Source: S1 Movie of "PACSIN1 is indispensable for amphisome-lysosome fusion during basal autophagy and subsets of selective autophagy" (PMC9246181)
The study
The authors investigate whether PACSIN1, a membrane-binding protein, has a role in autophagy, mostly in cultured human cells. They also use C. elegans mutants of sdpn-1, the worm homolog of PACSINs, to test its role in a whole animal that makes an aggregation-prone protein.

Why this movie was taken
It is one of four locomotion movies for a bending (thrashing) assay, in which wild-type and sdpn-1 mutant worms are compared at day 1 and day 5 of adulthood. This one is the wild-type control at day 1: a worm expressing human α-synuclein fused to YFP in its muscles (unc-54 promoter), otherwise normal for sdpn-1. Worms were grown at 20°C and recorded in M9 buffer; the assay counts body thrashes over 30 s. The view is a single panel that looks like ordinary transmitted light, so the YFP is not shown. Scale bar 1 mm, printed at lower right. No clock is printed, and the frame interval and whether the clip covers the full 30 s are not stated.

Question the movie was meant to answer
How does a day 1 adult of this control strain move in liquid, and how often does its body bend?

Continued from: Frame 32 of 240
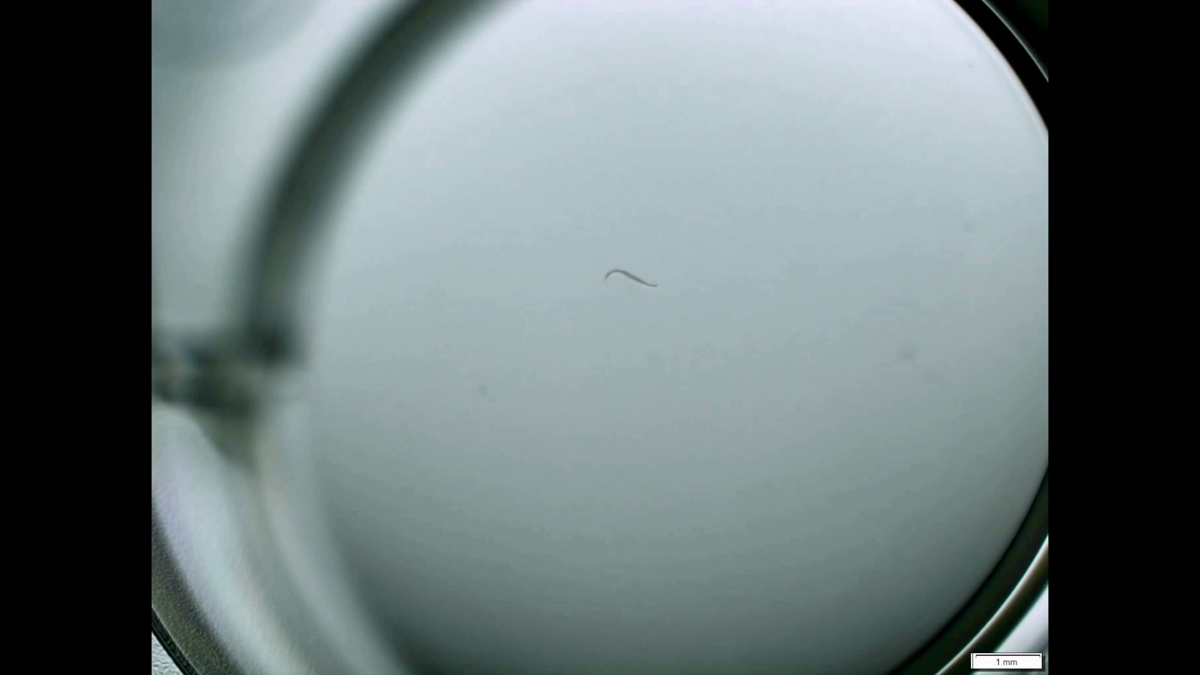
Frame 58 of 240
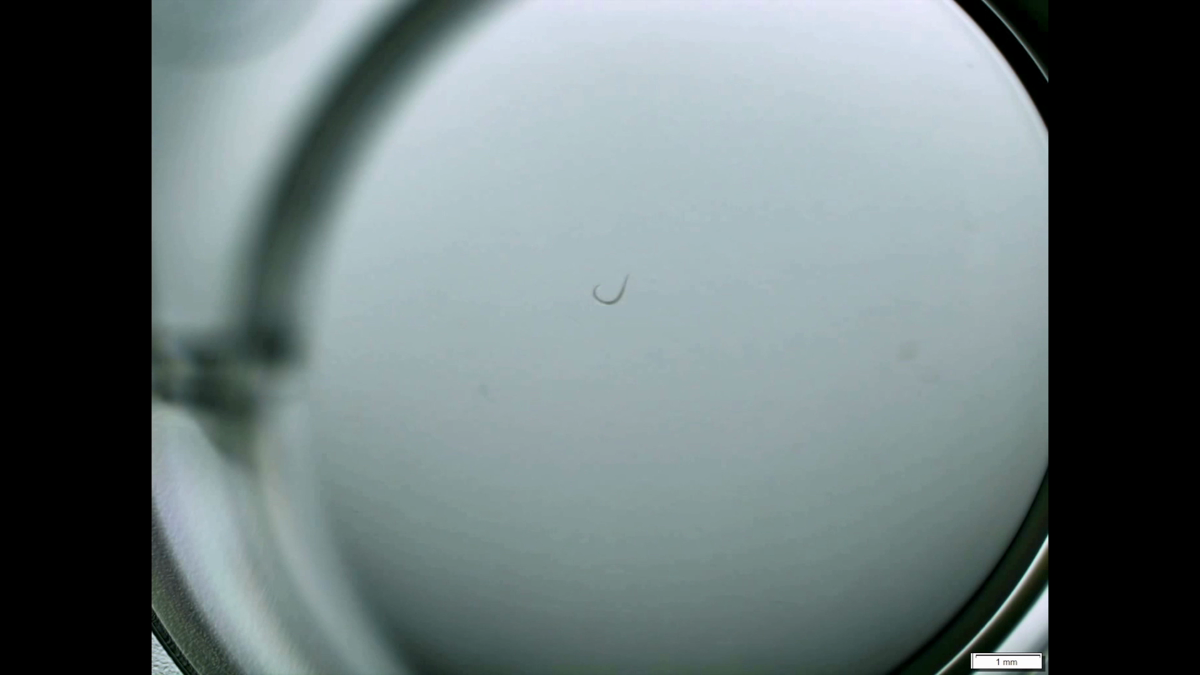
The worm keeps up the same alternating head-to-tail swimming, then drives one bend unusually deep. It returns to nearly the same S-shape after about nine frames. In between, a bend to one side grows at the presumed head and spreads through the mid-body. A fresh opposite bend then takes over the front and deepens into the current C, whose curved part turns the body through about 190 degrees, more than any stroke so far, while the tail end stays fairly straight. Motor neurons are therefore probably still passing contraction backward and switching sides in sequence, with extra drive to the front on this side.

Matched S-postures lie a little over a tenth of a body length apart, displaced toward the presumed head. This supports forward swimming and adds slow progress to the flexing I described earlier. The long axis has also swung gradually by some 50 degrees, so the swimming path is curved.

The mid-body has now reversed about twelve times. If the clip spans 30 s, nine frames give about 0.9 cycles per second, near the earlier average; a probable image hold within the cycle makes that approximate. At day 1, muscle carrying α-synuclein still sustains full, two-sided strokes.

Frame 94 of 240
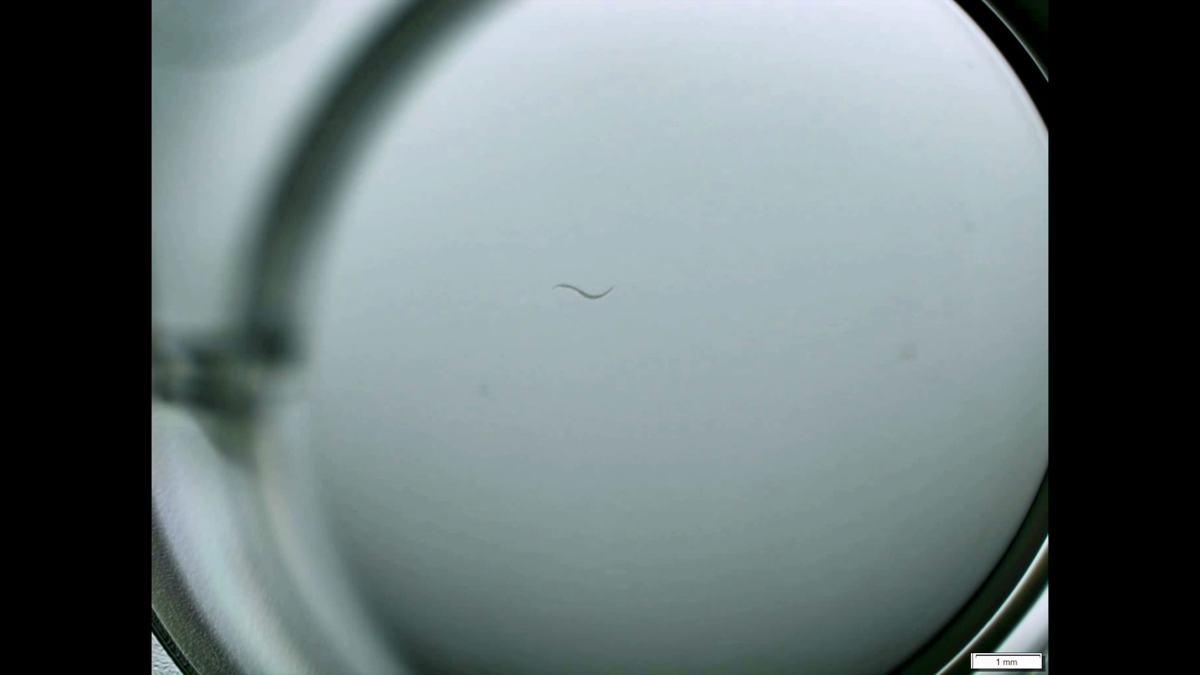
The worm interrupts its swimming with a full coil and then resumes it on a new heading. The deep front bend tightens until head and tail nearly meet in a closed loop. The presumed head then straightens out first while the bend leaves through the rear, assuming I followed the ends correctly through the loop. Matched postures before and after differ by about 50 degrees, turned toward the inside of the coil. This resembles an omega turn, in which strong one-sided contraction, usually ventral in crawling worms (PMC5030097), reorients the animal; here the ventral side cannot be seen. Prompt uncoiling argues against muscle locked in contraction.

Regular strokes return at once: a bend at the presumed head switches sides, moves into the rear half, and is replaced from the front by the opposite bend. That bend also travels back while the head turns again, leaving the present open S, a shallow changeover posture rather than a weaker contraction.

The body now lies about 0.4 body lengths further on, roughly headward, although fluid drift could contribute. About 18 reversals have passed. Similar C-shapes recur after about nine frames, or 0.9 cycles per second for a 30 s clip, including a probable image hold, so day 1 muscle carrying α-synuclein keeps its pace apart from the coil.

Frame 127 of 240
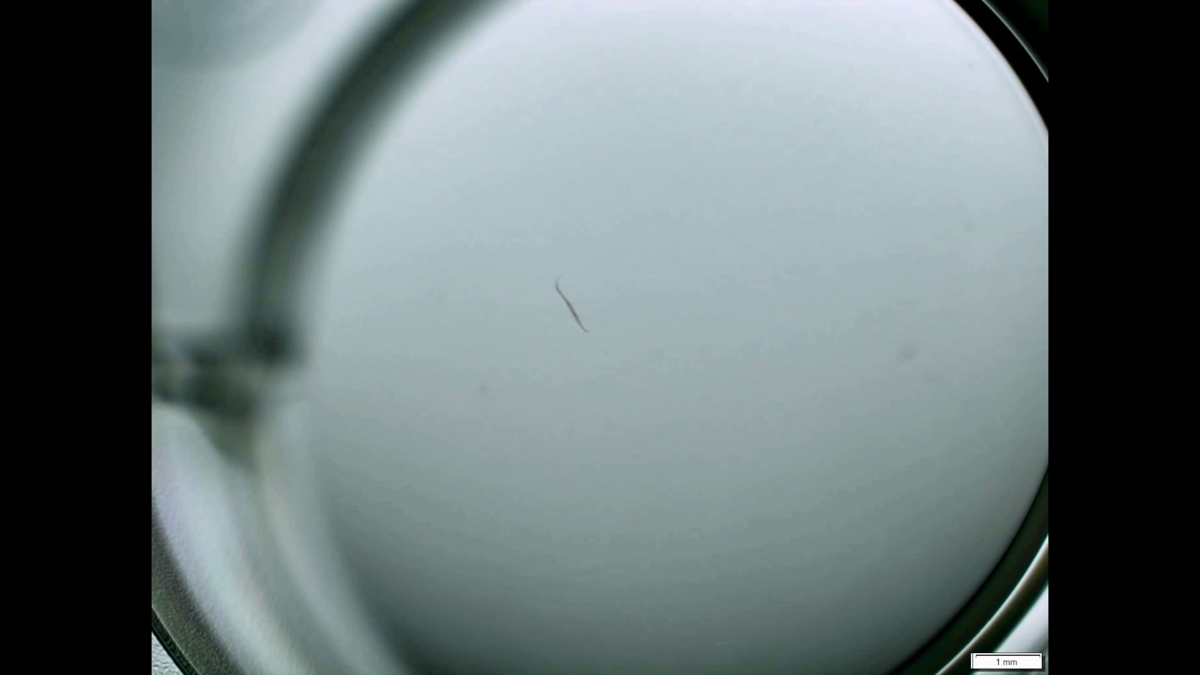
The worm breaks its even swimming with a second coil, deeper than the first, curling until the presumed head nearly meets the body, then uncoiling and resuming waves. The bend stays on one side for well over ten frames, when a normal half-stroke takes four or five, and winds through about 280 degrees. As it opens, the front straightens first while a bend remains near the tail. The front then curves the other way, making an S. By the end the body is almost straight, with a small opposite hook at the head tip, probably the next stroke. This order fits the usual head-to-tail wave, assuming I tracked the ends correctly through the coil.

The coil resembles an omega turn and bends to the same side as the first, as expected if both are ventral, since deep coils in crawling worms are ventrally biased (PMC5030097). The body axis in matched postures now differs by about 60 degrees from before, again turned toward the inside of the coil, which supports steering. Prompt uncoiling argues against muscle locked in contraction.

Such turns would lower a thrash count without any muscle weakness, because one long bend takes the place of two or three strokes. The body's net shift is only about a third of its length, and about 23 reversals have now passed.

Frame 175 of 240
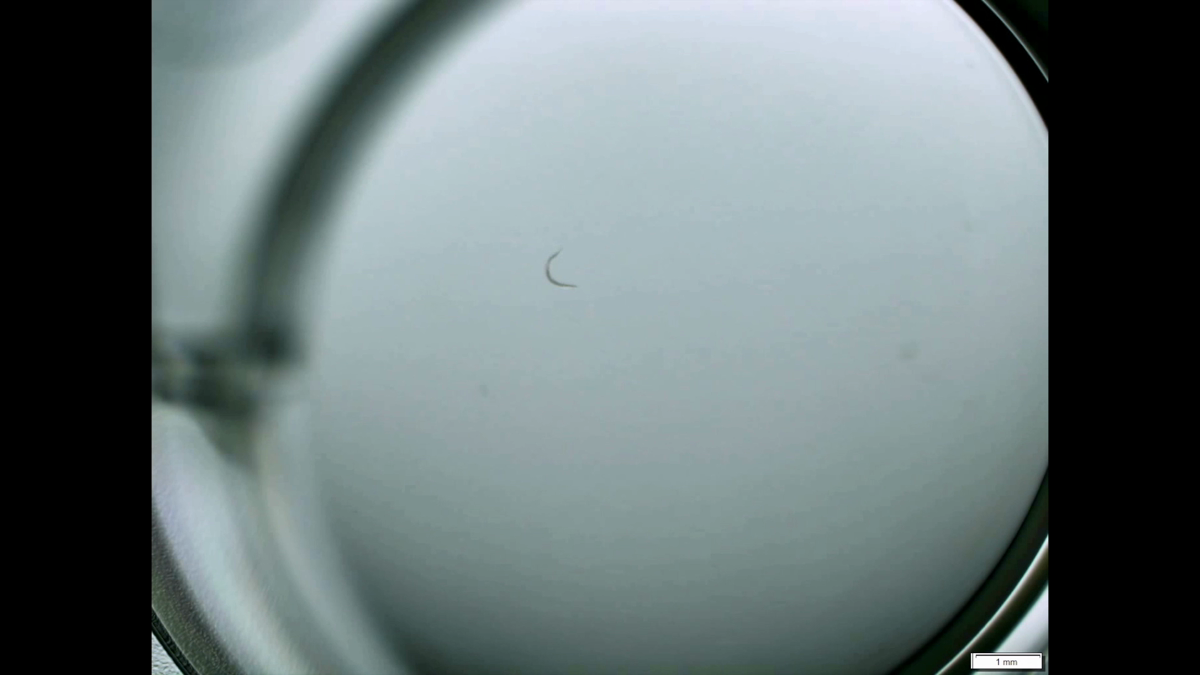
The worm has settled back into regular forward swimming after its second coil, at the same pace as before it. The first strokes afterwards stay lopsided: bends toward the side of the coil remain deep, and the body axis swings a further 30 degrees or so the same way. Then the strokes even out and the axis drifts slowly back, so its present direction resembles that just after the coil although the path between was curved. The reorientation was therefore not finished when the body uncoiled; the turning bias probably outlasted the coil for two or three cycles.

In the latest cycle, a bend starts at the presumed head, spreads into a C and deepens in the rear half as the front straightens. The opposite bend then takes over the mid-body and gives way to a fresh C like the first. The two matching C's are nine frames apart, again about 0.9 cycles per second if the clip spans 30 s, including a probable held image, and the whole interval holds a little over five cycles, or eleven reversals.

The body lies roughly 0.6 body lengths further toward the head, a little over a tenth of a length per cycle. The motor circuit has returned to its forward rhythm, and day 1 muscle carrying α-synuclein shows no visible fatigue.

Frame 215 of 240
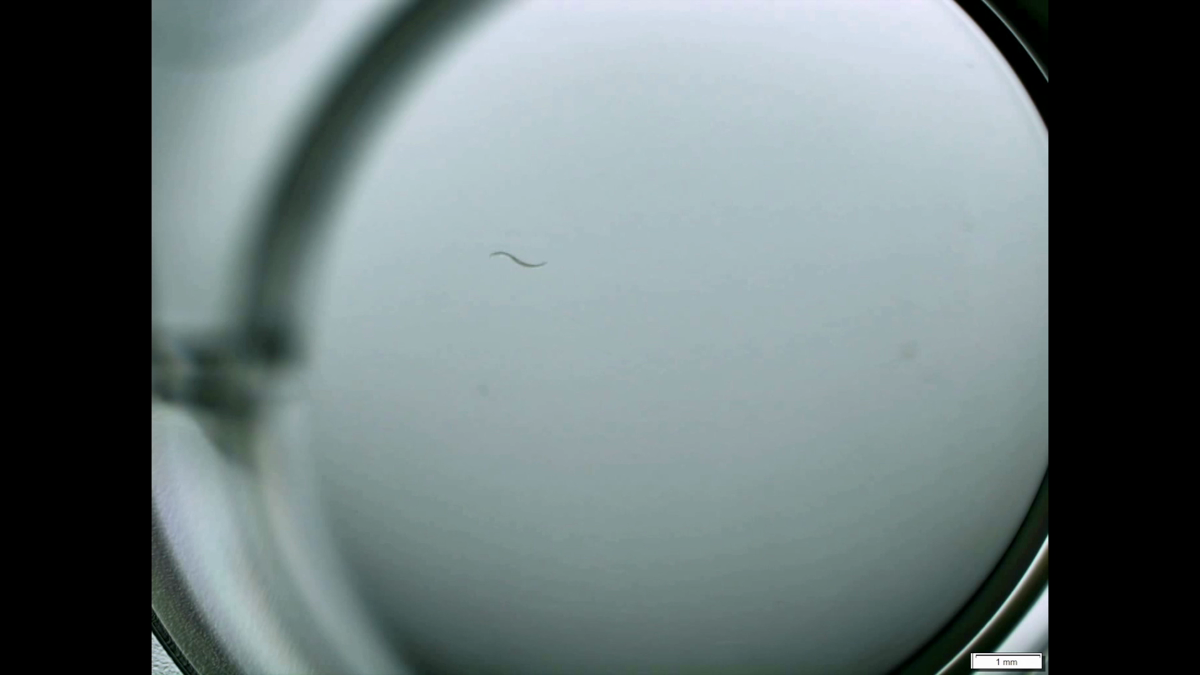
The worm is still swimming forward with full two-sided strokes, so late in the recording its motor circuit and muscle show no visible fatigue. In the latest cycle, a C gives way to an opposite bend at the presumed head. That bend moves into the mid-body and rear, and the front then switches sides again to form a new C. The present S catches the next handover: the front has already reversed while the rear keeps the older curve, probably with muscle active on opposite sides at once. Its shallowness reflects that phase, because a deep C came just before it.

Similar C's recur after about nine frames, again including a held image, and this interval holds about four cycles. The mid-body has reversed about 42 times so far, counting a few reversals that the skipped images must hide, so the pace has changed little apart from the coils.

The body lies about 0.7 body lengths further headward, somewhat more per cycle than before. S-postures matched for stroke phase have turned about 45 degrees without any coil, so the worm, or the fluid carrying it, is turning gradually, to the side opposite the coils.

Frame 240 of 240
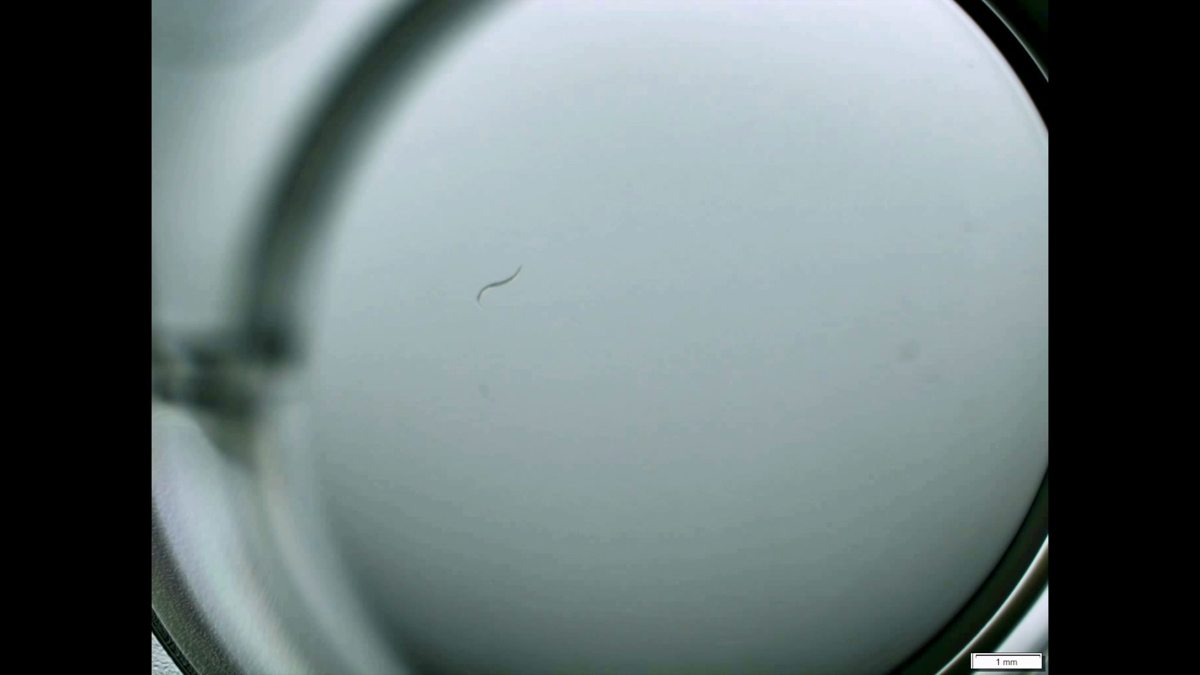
The worm ends the recording still swimming forward with full two-sided strokes, so its day 1 muscle, despite carrying α-synuclein, shows no visible fatigue. In the final cycle, a held C loosens as the front turns the opposite way, and that new bend deepens and spreads into mid-body. The front then switches back, and switches once more to give the closing S. Motor neurons are probably still alternating the two sides and passing each contraction rearward.

Matching S-shapes come only six frames apart here, but the body nearly inverts in the last single step, so uneven image timing explains this better than faster muscle. Over the whole interval three cycles take about 25 frames, no slower than at the start. The total is about 48 mid-body reversals, or 24 full cycles.

Between matched S-postures the body axis has turned another 45 degrees, the same way as in the previous interval and without a coil, and the body has shifted about half a length. This worm gives the young baseline; any sdpn-1 or ageing effect needs the companion movies.

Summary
A day 1 adult worm swims by alternating contraction of dorsal and ventral body-wall muscle, which bends a pressurised body. From other work, cholinergic neurons excite one side, GABAergic neurons relax the other, and stretch coupling through B-type motor neurons passes each bend along (PMC8560089).

The worm starts in a held J (frames 1–4), then reverses its bend repeatedly from frame 5 onward. New curves begin at the presumed head while older ones leave through the rear (frames 29–32, 94, 240). Two coils to the same side interrupt swimming, the first at frames 58–65 and a deeper one at frames 108–125; the worm leaves them turned by about 50° and 60°, and turns further after the second. Between and after coils its axis drifts slowly the other way. Stroke depth and pace are no lower at frame 240 than at the start, so this worm shows no visible fatigue.

The body shifts about 2.4 mm, along a curved path of about 3 mm, mostly headward. Images are held for five frames out of every twelve, in this movie and its three companions alike, so the holds come from the recording and are not pauses.

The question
The movie largely answers how this control moves: two-sided, head-to-tail bending with slow forward progress, occasional coils and gradual turning.

Its bend count is about 48 single bends (24 full cycles) per clip, of which about four are inferred in skipped images, with roughly nine frames per cycle outside the coils. Each hold hides about half a cycle. The body change across a hold scales with swimming speed in the slower day 5 companion as well, which argues against whole hidden cycles. If the clip lasts 30 s, this is about 0.8 full cycles per second on average and 0.9 while swimming steadily; the frame interval is not stated, so the rate in seconds is conditional. Muscle α-synuclein lowers motility in other work (PMC3744922), so this control may already be slower than a non-transgenic worm. One worm cannot show an effect of sdpn-1, age or α-synuclein.

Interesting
1. The worm coils twice to the same side (frames 58–65 and 108–125) and each time leaves turned toward the inside of the coil, probably omega-like steering turns, which are ventrally biased in crawling worms (PMC5030097). I am sure of the coils and fairly sure they reorient the body; that the side is ventral is a guess. Higher magnification, using the vulva to mark the ventral side, plus turn counts across strains, would test it. The second coil takes the place of two or three strokes, so such turns could lower thrash counts without muscle weakness.

2. The front begins each stroke before the rear finishes the last (frames 29–32, 94, 240). This delay may reflect stretch coupling between segments, and could reveal loss of coordination that a thrash count misses. The overlap is clear; its mechanism is a guess. Evenly timed curvature maps, with coupling perturbed, would test it.

3. After about frame 150 the swimming axis turns steadily by about 120° without a coil, opposite to the coils, and it drifts the same way before and between them. Slightly unequal dorsal and ventral bending, from neural steering or uneven muscle strength, could cause this. The turning is clear but its cause is uncertain, because fluid rotation remains possible. Tracer beads, curvature bias and α-synuclein::YFP imaging in each muscle strip would separate these.

